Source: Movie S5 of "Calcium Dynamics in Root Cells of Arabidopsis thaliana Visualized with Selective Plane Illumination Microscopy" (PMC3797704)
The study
The authors use light-sheet microscopy (SPIM) with two simultaneous detection channels to image a FRET calcium sensor in roots of living Arabidopsis seedlings (12–14 days old, held vertically with the root in solution), and follow the root tip when chemical stimuli are added.

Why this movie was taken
It is the external ATP treatment in the line with the sensor Cameleon YC3.6 targeted to nuclei (NLS-YC3.6), so isolated spots are nuclei. ATP was added to one corner of the chamber (0.1 mM final). According to the text, the same root had received 1 mM L-glutamate a few minutes earlier and had recovered. One panel: a time series of the FRET ratio (cpVenus/CFP) in a single optical plane of the primary root tip; a higher ratio means higher calcium. The colour scale is not given; brighter, yellow-white colours presumably mean a higher ratio. The movie plays at 4 times real time; single planes were typically taken at 2–10 Hz, but the exact interval, the moment of ATP addition and a scale bar are not given.

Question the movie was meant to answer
Does nuclear calcium change in the root tip after external ATP is added, and if so where, when and for how long?

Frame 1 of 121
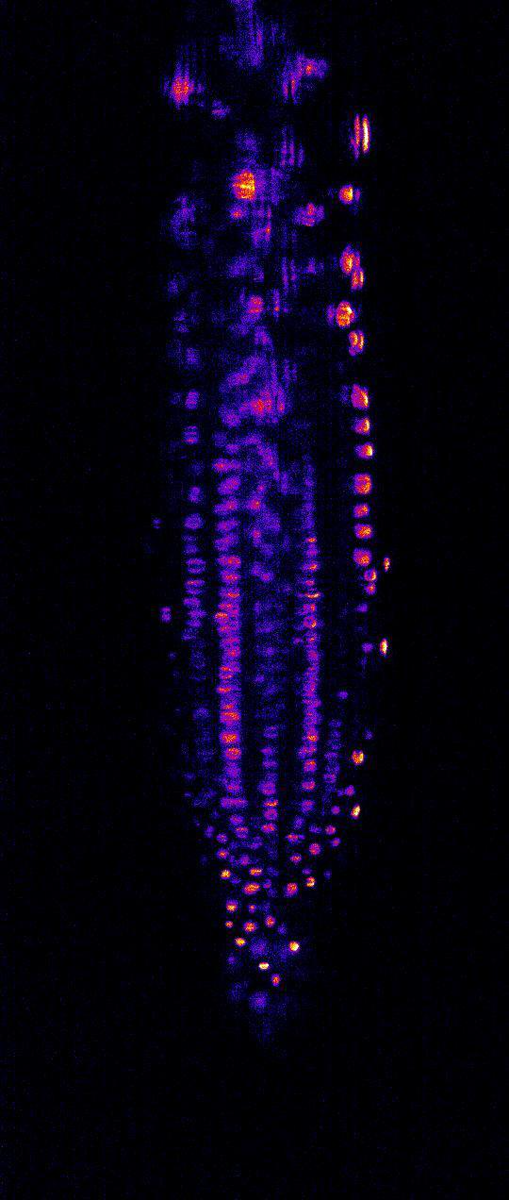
The growing tip of an Arabidopsis root is at work here, with its nuclei reporting their own calcium. Root cap cells cover the apex. Behind them the meristem adds cells to long files, where flattened nuclei stack closely because the cells are short. Farther shootward, nuclei are larger and more widely spaced as cells expand and elongate. Some nuclei appear as rings, probably because the nucleolus excludes the sensor.

Resting plant cells keep free calcium low by pumping it into the wall, vacuole and ER. ATP outside a cell usually signals damage. In other work, the receptor kinase DORN1 (P2K1) binds it and triggers calcium entry into the cytosol. Calcium can then reach the nucleus through nuclear pores, or be released from the nuclear envelope. The experiment asks which nuclei follow, in what order, and for how long.

Most nuclei now look close to rest, with a low signal along the inner files and stele, consistent with recovery from the earlier glutamate. Scattered nuclei in the cap and along one outer flank are brighter. That could be real calcium differences, but one-sided illumination or uneven sensor signal is as likely, so each nucleus is best compared with itself over time. Nothing yet shows a response to ATP.

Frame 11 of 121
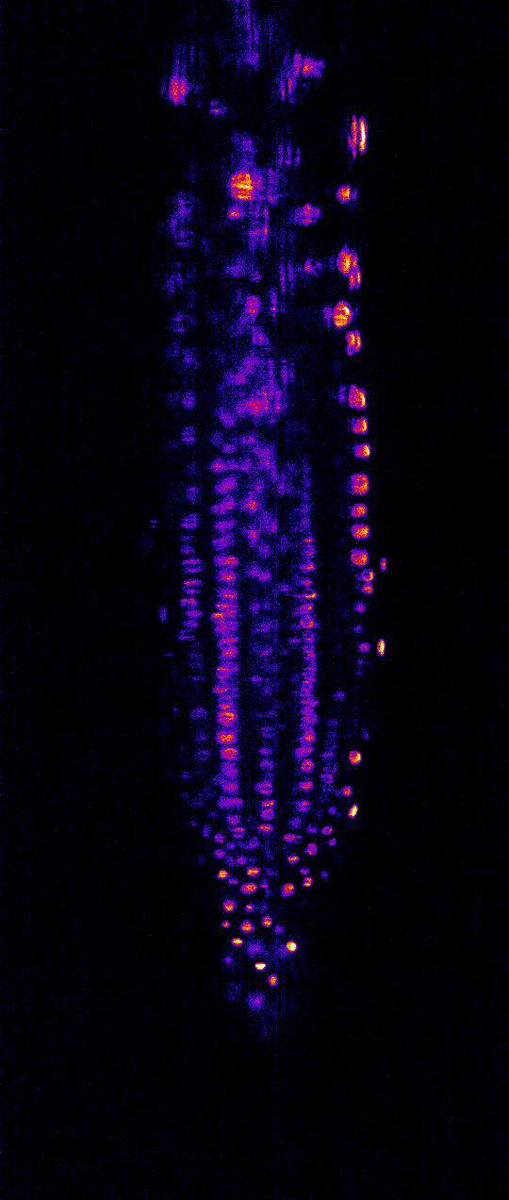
The root tip's nuclei hold their calcium steady over this interval, so no ATP response has begun. Compared with itself, almost every nucleus in the cap, the meristem files and the elongating region keeps nearly the same ratio. That fits resting cells whose pumps balance calcium leak, and no late wave from the earlier glutamate is visible. The exception is one small nucleus at the outer edge of the brighter flank, probably in a lateral root cap cell, which fades to about half. No neighbour follows, so it is more likely slipping out of the thin optical plane than losing calcium.

The other bright nuclei in the cap and along that flank show no brief spikes. This favours a fixed cause, such as uneven illumination or sensor signal, although a steadily higher resting calcium remains possible.

In the last frame the whole root jumps slightly sideways as a unit, with no change in ratio. Liquid pushed in as ATP is added probably does this: in the glutamate recording of the same root, a similar jolt comes shortly before the response. If so, the ATP has not yet produced a detectable nuclear response.

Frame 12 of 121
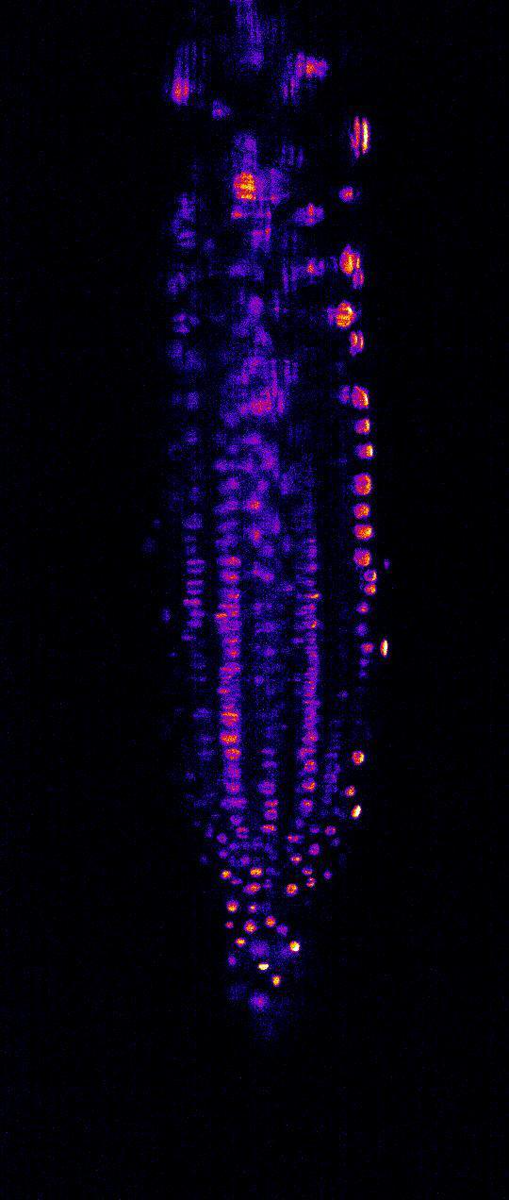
The root tip's nuclei still show no calcium response. The cap, the meristem files and the larger shootward nuclei each keep about the same ratio, while the whole root springs back from its sideways jolt and stops slightly beyond where it had been.

A few nuclei do change. The small nucleus at the outer edge of the brighter flank, probably in a lateral root cap cell, dims sharply, and some in the stele look a little different, but their neighbours in the same files do not follow. A calcium signal triggered by ATP arriving from outside should instead raise the ratio in groups of exposed cells. The scattered changes are better explained by the moving root carrying nuclei slightly into or out of the thin optical plane.

A jolt followed at once by a return fits a brief push of liquid, probably the ATP being added, rather than growth or steady drift. If it was, the push alone has not set off a touch response in these nuclei, and receptor activation and any calcium entry have not yet raised nuclear calcium detectably.

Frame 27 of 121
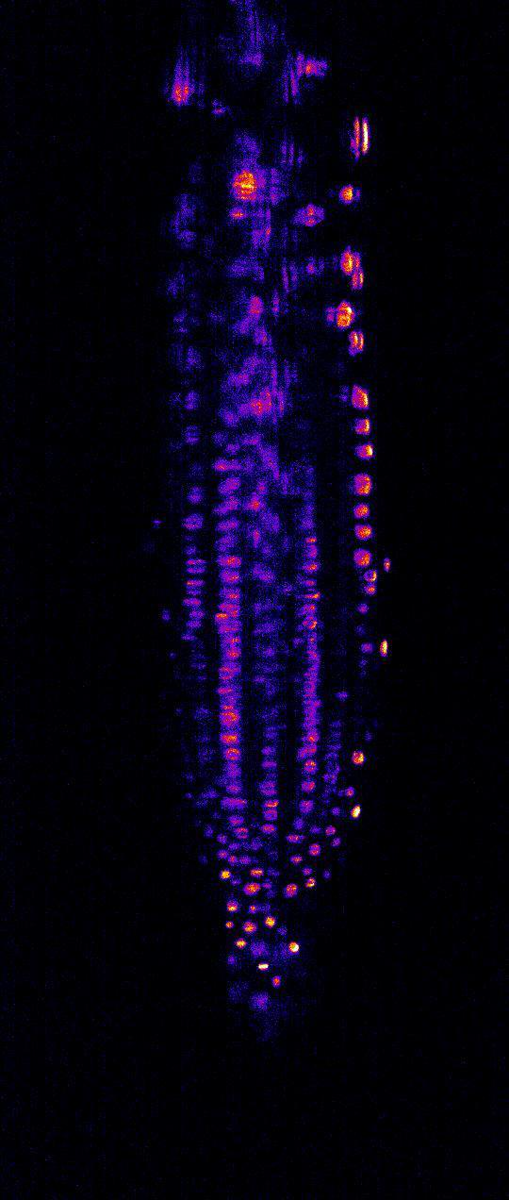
The root tip's nuclei still keep their calcium at the starting level, with no wave or group response in the cap, meristem files or larger shootward nuclei. The root has settled after its jolt, so the same nuclei can be compared more securely. The bright file along one flank holds its ratio nucleus by nucleus, and the fainter stele and opposite flank vary only as much as they flicker from moment to moment.

The small nucleus at the edge of the brighter flank, which had dimmed, is bright again while its neighbours stay unchanged. That supports the view that it briefly slipped out of the optical plane, although a change in that one cell's calcium cannot be excluded.

If the jolt marked the addition, ATP entering at a corner of the chamber probably has yet to reach these cells by mixing and diffusion, or any calcium entering the cytosol has not detectably reached the nuclei. The quiet stretch also argues against the mechanical disturbance itself as a trigger. It serves as a stable baseline for judging a later rise.

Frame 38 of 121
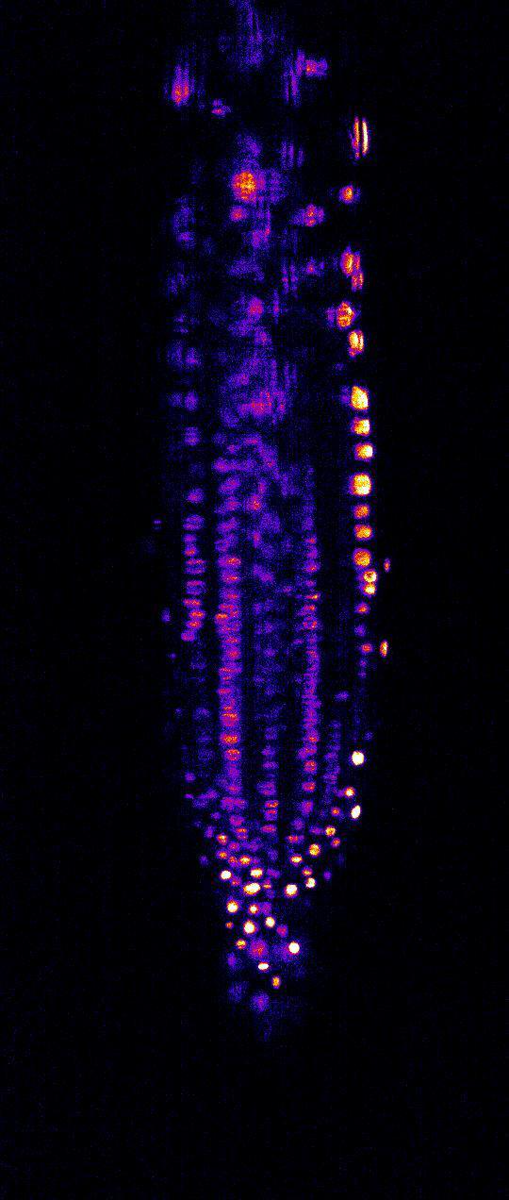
The root tip now begins its calcium response, most likely to ATP. Nuclei in the root cap and around the meristem's apex rise together over several frames, soon followed by lateral root cap nuclei on the brighter flank. Later, a run of probably epidermal nuclei farther shootward on that flank brightens, and a few on the opposite flank begin to rise. Each nucleus keeps its place, so drift cannot explain this group change.

The stele, inner files and most larger shootward nuclei stay near baseline. This outside-first pattern fits ATP binding surface receptors, probably DORN1, and calcium entering exposed cells before reaching their nuclei. The flank rise skips part of the file, so it may reflect ATP's arrival or differing cell sensitivity rather than a wave passed from cell to cell. No responding group has clearly recovered, which suggests entry still outpaces the pumps, although the brightest nuclei may be saturating the display.

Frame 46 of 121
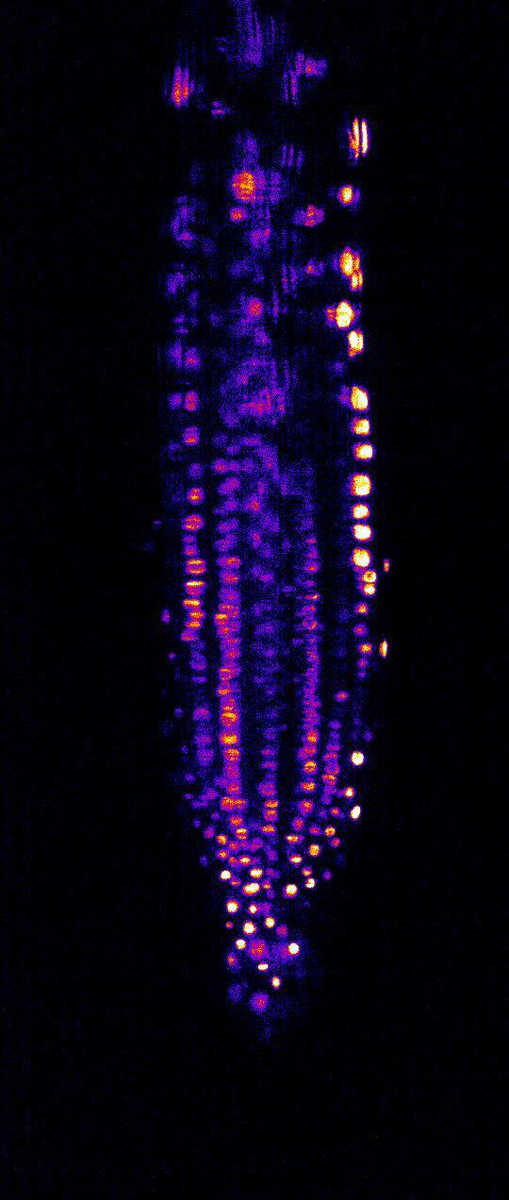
The calcium response is spreading along both flanks and starting to move inward. On the brighter flank, the lagging nuclei in the probable epidermal file quickly catch up with their neighbours, so the gap noted earlier was a delay rather than a lack of response. Larger nuclei farther shootward then rise more gradually. The opposite epidermal file also climbs, though to a lower displayed level.

Inner files, probably cortex or endodermis, now brighten modestly, mainly toward their rootward ends near the already active apex. The rootward tip of the central stele rises with them, while the rest of the stele stays near baseline. Inward spread therefore begins where the inner tissues lie closest to the apex. ATP could be diffusing inward through the walls, which in other work lack a sealed endodermal barrier this close to the tip; a signal relayed between cells could give the same order.

Cap nuclei stay high without clear recovery, so calcium supply probably still matches or exceeds removal there, although display saturation could hide further rises or small declines.

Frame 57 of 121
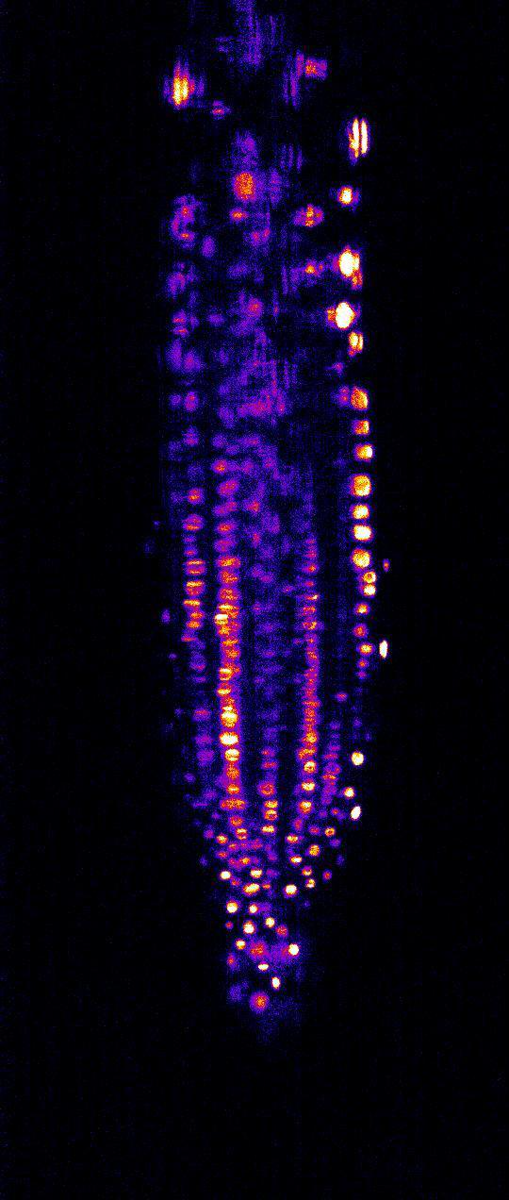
The calcium response is now splitting by tissue and age: the first epidermal cells begin to recover while inner cells are still rising. On the brighter flank, meristematic and early elongating nuclei in the probable epidermal file slip gradually from their peak, while larger nuclei just shootward stay high. Calcium removal by pumps and exchangers probably now exceeds supply in the earlier responders, perhaps as ATP-triggered entry wanes. These nuclei keep their places, so this is unlikely to be drift.

The opposite epidermis shows the same split: early responders near the start of elongation begin to slip, while several larger nuclei farther shootward are still climbing, one of them strongly. Both inner files, probably cortex or endodermis, strengthen steadily, most near the apex but now also farther shootward, and large, probably cortical nuclei inside the brighter epidermis start to rise. The stele stays low except near its rootward end. The order supports delayed inward spread, but still cannot separate ATP diffusion from cell-to-cell relay. Many cap nuclei remain high, with possible saturation hiding early recovery.

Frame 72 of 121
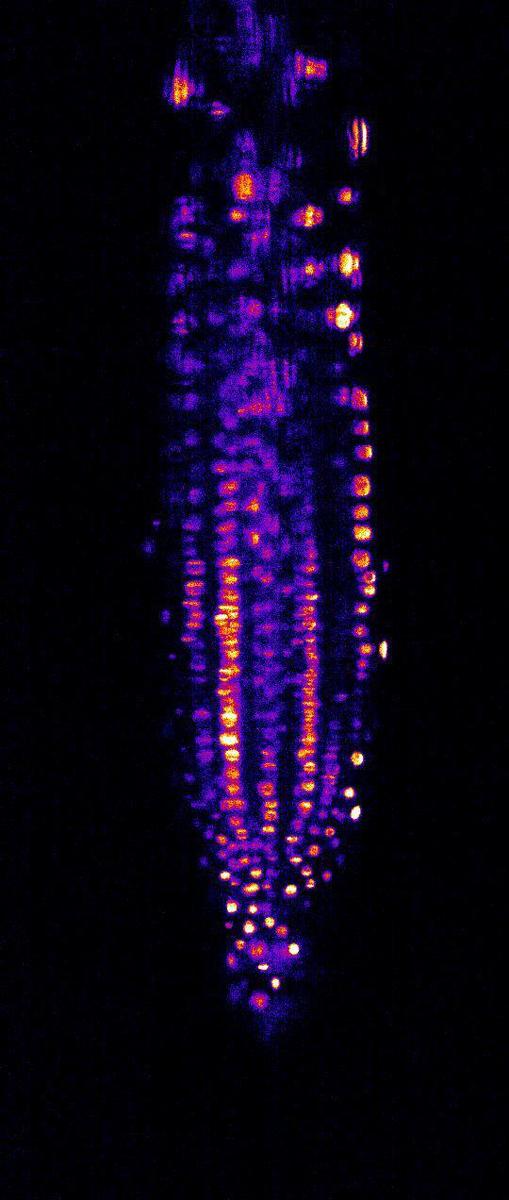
The outer cells are now recovering broadly while the inner tissues hold or still gain calcium. On the brighter flank, epidermal nuclei keep falling slowly, and the larger shootward nuclei that rose last now fall too, so recovery follows roughly the order of onset. The opposite epidermis also declines, including its late-rising large nucleus far shootward. Calcium removal probably now exceeds supply in these cells, through receptor desensitisation, channel closure or breakdown of ATP by wall apyrases; the movie cannot separate these.

The two inner files stay high near the apex, close to a plateau, and gain modestly farther shootward. A few stele nuclei near the start of elongation brighten steadily in place, as do large nuclei just inside the brighter epidermis, probably cortical. Most of the stele remains low. Falling epidermis beside sustained inner files argues against scattered epidermal light explaining the inner signal. Many cap nuclei are still high, with only slight dimming in some.

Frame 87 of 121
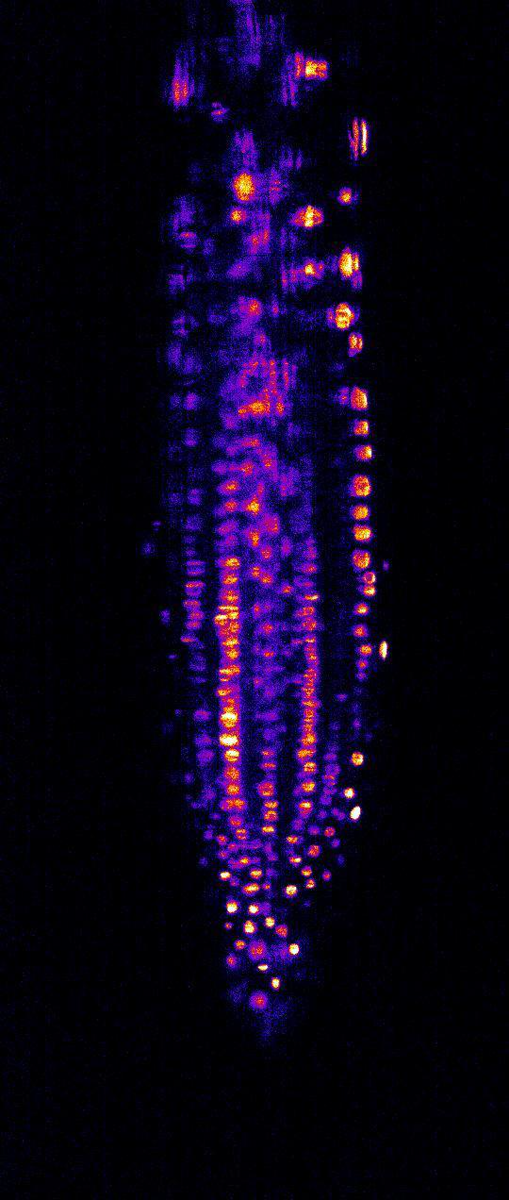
The calcium response has now moved deepest, with stele cells still gaining while the files around them begin to recover. Around the start of elongation, stele nuclei brighten slowly and steadily in place, and several farther rootward gain slightly. The two inner files, which had plateaued, now slip on both sides. Calcium removal there probably now exceeds supply, as happened earlier in the epidermis. The stele rises while its neighbours fall, which argues against scattered light from them. Its delay fits slow ATP diffusion through the walls or a signal relayed inward, but stele cells could also simply respond more slowly.

The epidermis is no longer uniform. Its larger shootward nuclei and most of the opposite flank still decline, but on the brighter flank several early elongating nuclei have stopped falling and begin to climb again, weakly. These were the first epidermal cells to recover, so their calcium supply may be resuming.

Large nuclei shootward, including probable cortical ones inside the brighter epidermis, are still rising, so the older end of the field responds late as well. Many cap nuclei stay high with only slight dimming, so their bright baseline and possible saturation still obscure how far they have recovered.

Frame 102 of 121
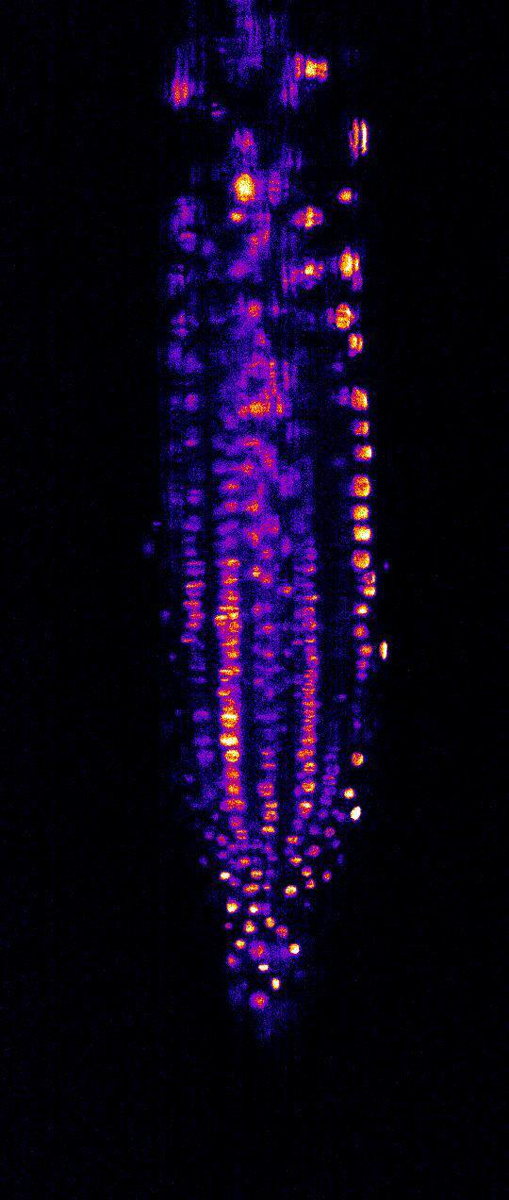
The epidermis now raises its calcium a second time, weakly, while the deeper tissues level off. On the brighter flank, nuclei through the meristem and early elongation brighten again in place by roughly a tenth, and the opposite flank starts a similar small climb. Inner files and lateral root cap beside them fall meanwhile, and the root does not move, so brighter light or focus is an unlikely cause. ATP remaining outside could reopen entry in cells that have recovered, or calcium could be released from stores. In other work, ATP sets off unsynchronised oscillations of nuclear calcium (PMC6943698), and the uneven timing here fits that loosely.

The stele has largely stopped gaining. Its nuclei around the start of elongation hold about level, and those slightly rootward dim a little, so removal has probably caught up with supply there too. The two inner files lose a little more along the meristem but stay among the brighter inner tissues.

A few large nuclei in the centre and far shootward still brighten, and most cap nuclei barely change. The response is therefore not a single rise and fall: the outer layer has a second, smaller phase.

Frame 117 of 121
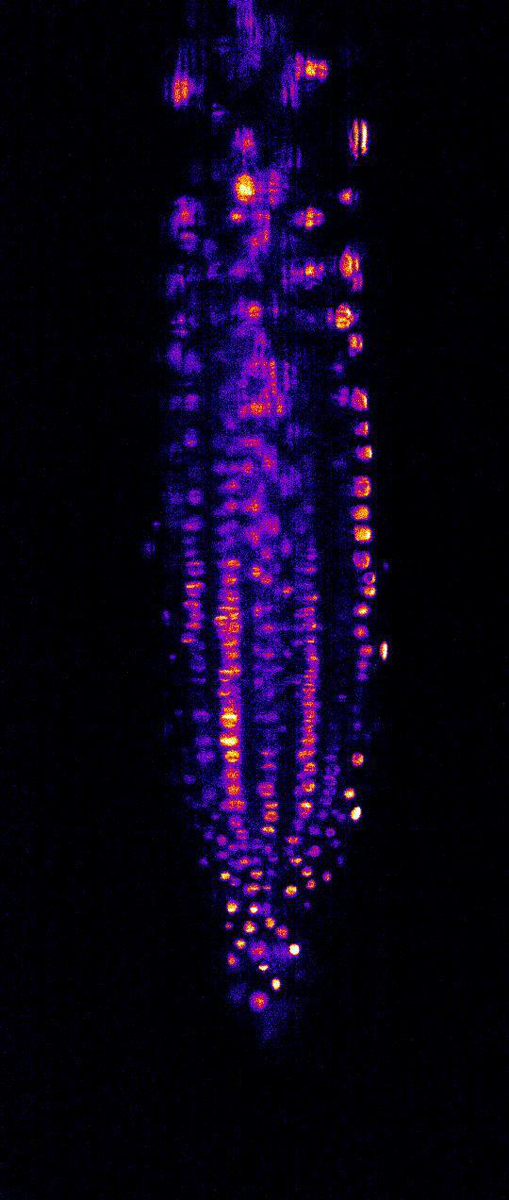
The brighter epidermal file now ends its second rise and recovers quickly, while the stele, last to respond, joins the recovery. Along that flank, nuclei lose about a fifth of their signal in place and approach their starting level, and the larger shootward nuclei fall with them. Opposite epidermal nuclei, later in their second rise, only level off. Stele nuclei around the start of elongation dim slightly but fairly steadily, and the two inner files keep slipping along the meristem. Pumps and exchangers probably now remove calcium faster than it enters in most layers. Faster bleaching of cpVenus than CFP could add to so broad a fall, though the steady baseline before the response argues against a large effect.

Recovery remains incomplete: the inner files and many stele nuclei are still well above their starting level, perhaps because ATP or open channels persist there. Cap nuclei near the meristem ease slightly, and those at the very tip barely change. The movie now supports a nuclear response that starts at the apex and outer cells, reaches the stele late, repeats weakly in the epidermis, and outlasts the recording in inner tissues.

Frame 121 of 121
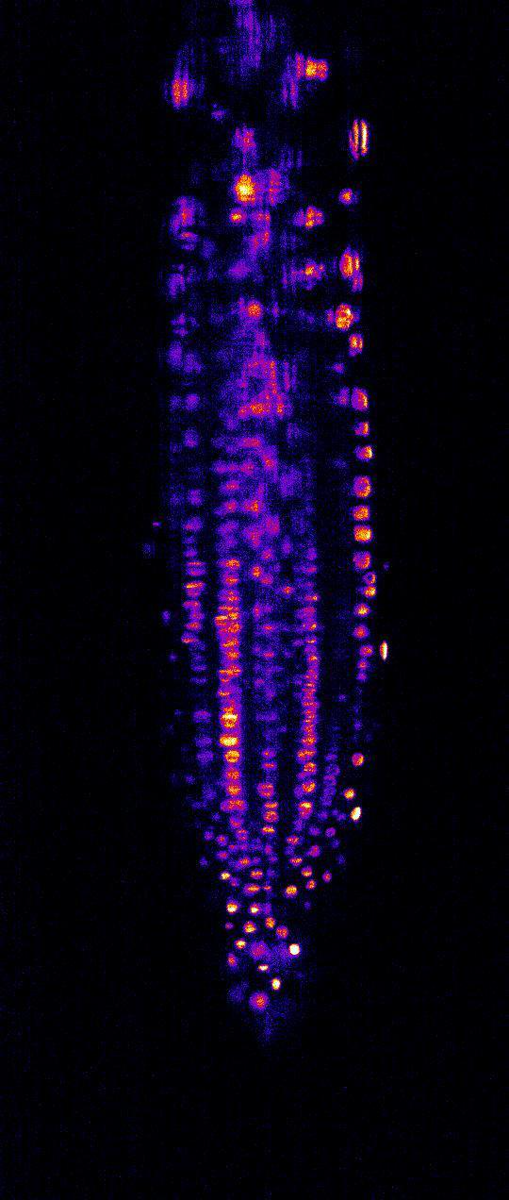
The root tip ends the recording with nuclear calcium still falling. Over these last few frames the average nucleus loses about 4% in a steady slide. The brighter epidermis falls fastest and is now close to its starting level. The inner files, the stele around the start of elongation and the cap ease more slowly. Calcium removal therefore still exceeds supply in most layers, and no further rise begins.

The inner files keep almost half of their rise, and the stele rather more, so their return to rest, and the full duration of the response, is not captured. Because the sensor reports only nuclei, the movie cannot show whether this calcium came in from the cytosol or was released at the nuclear envelope. Blaming ATP rather than the disturbance of adding it also remains an inference, though a fairly strong one: the earlier jolt of the root was followed by a long quiet stretch, not by an immediate touch response. A mock addition or a root lacking DORN1 would test it.

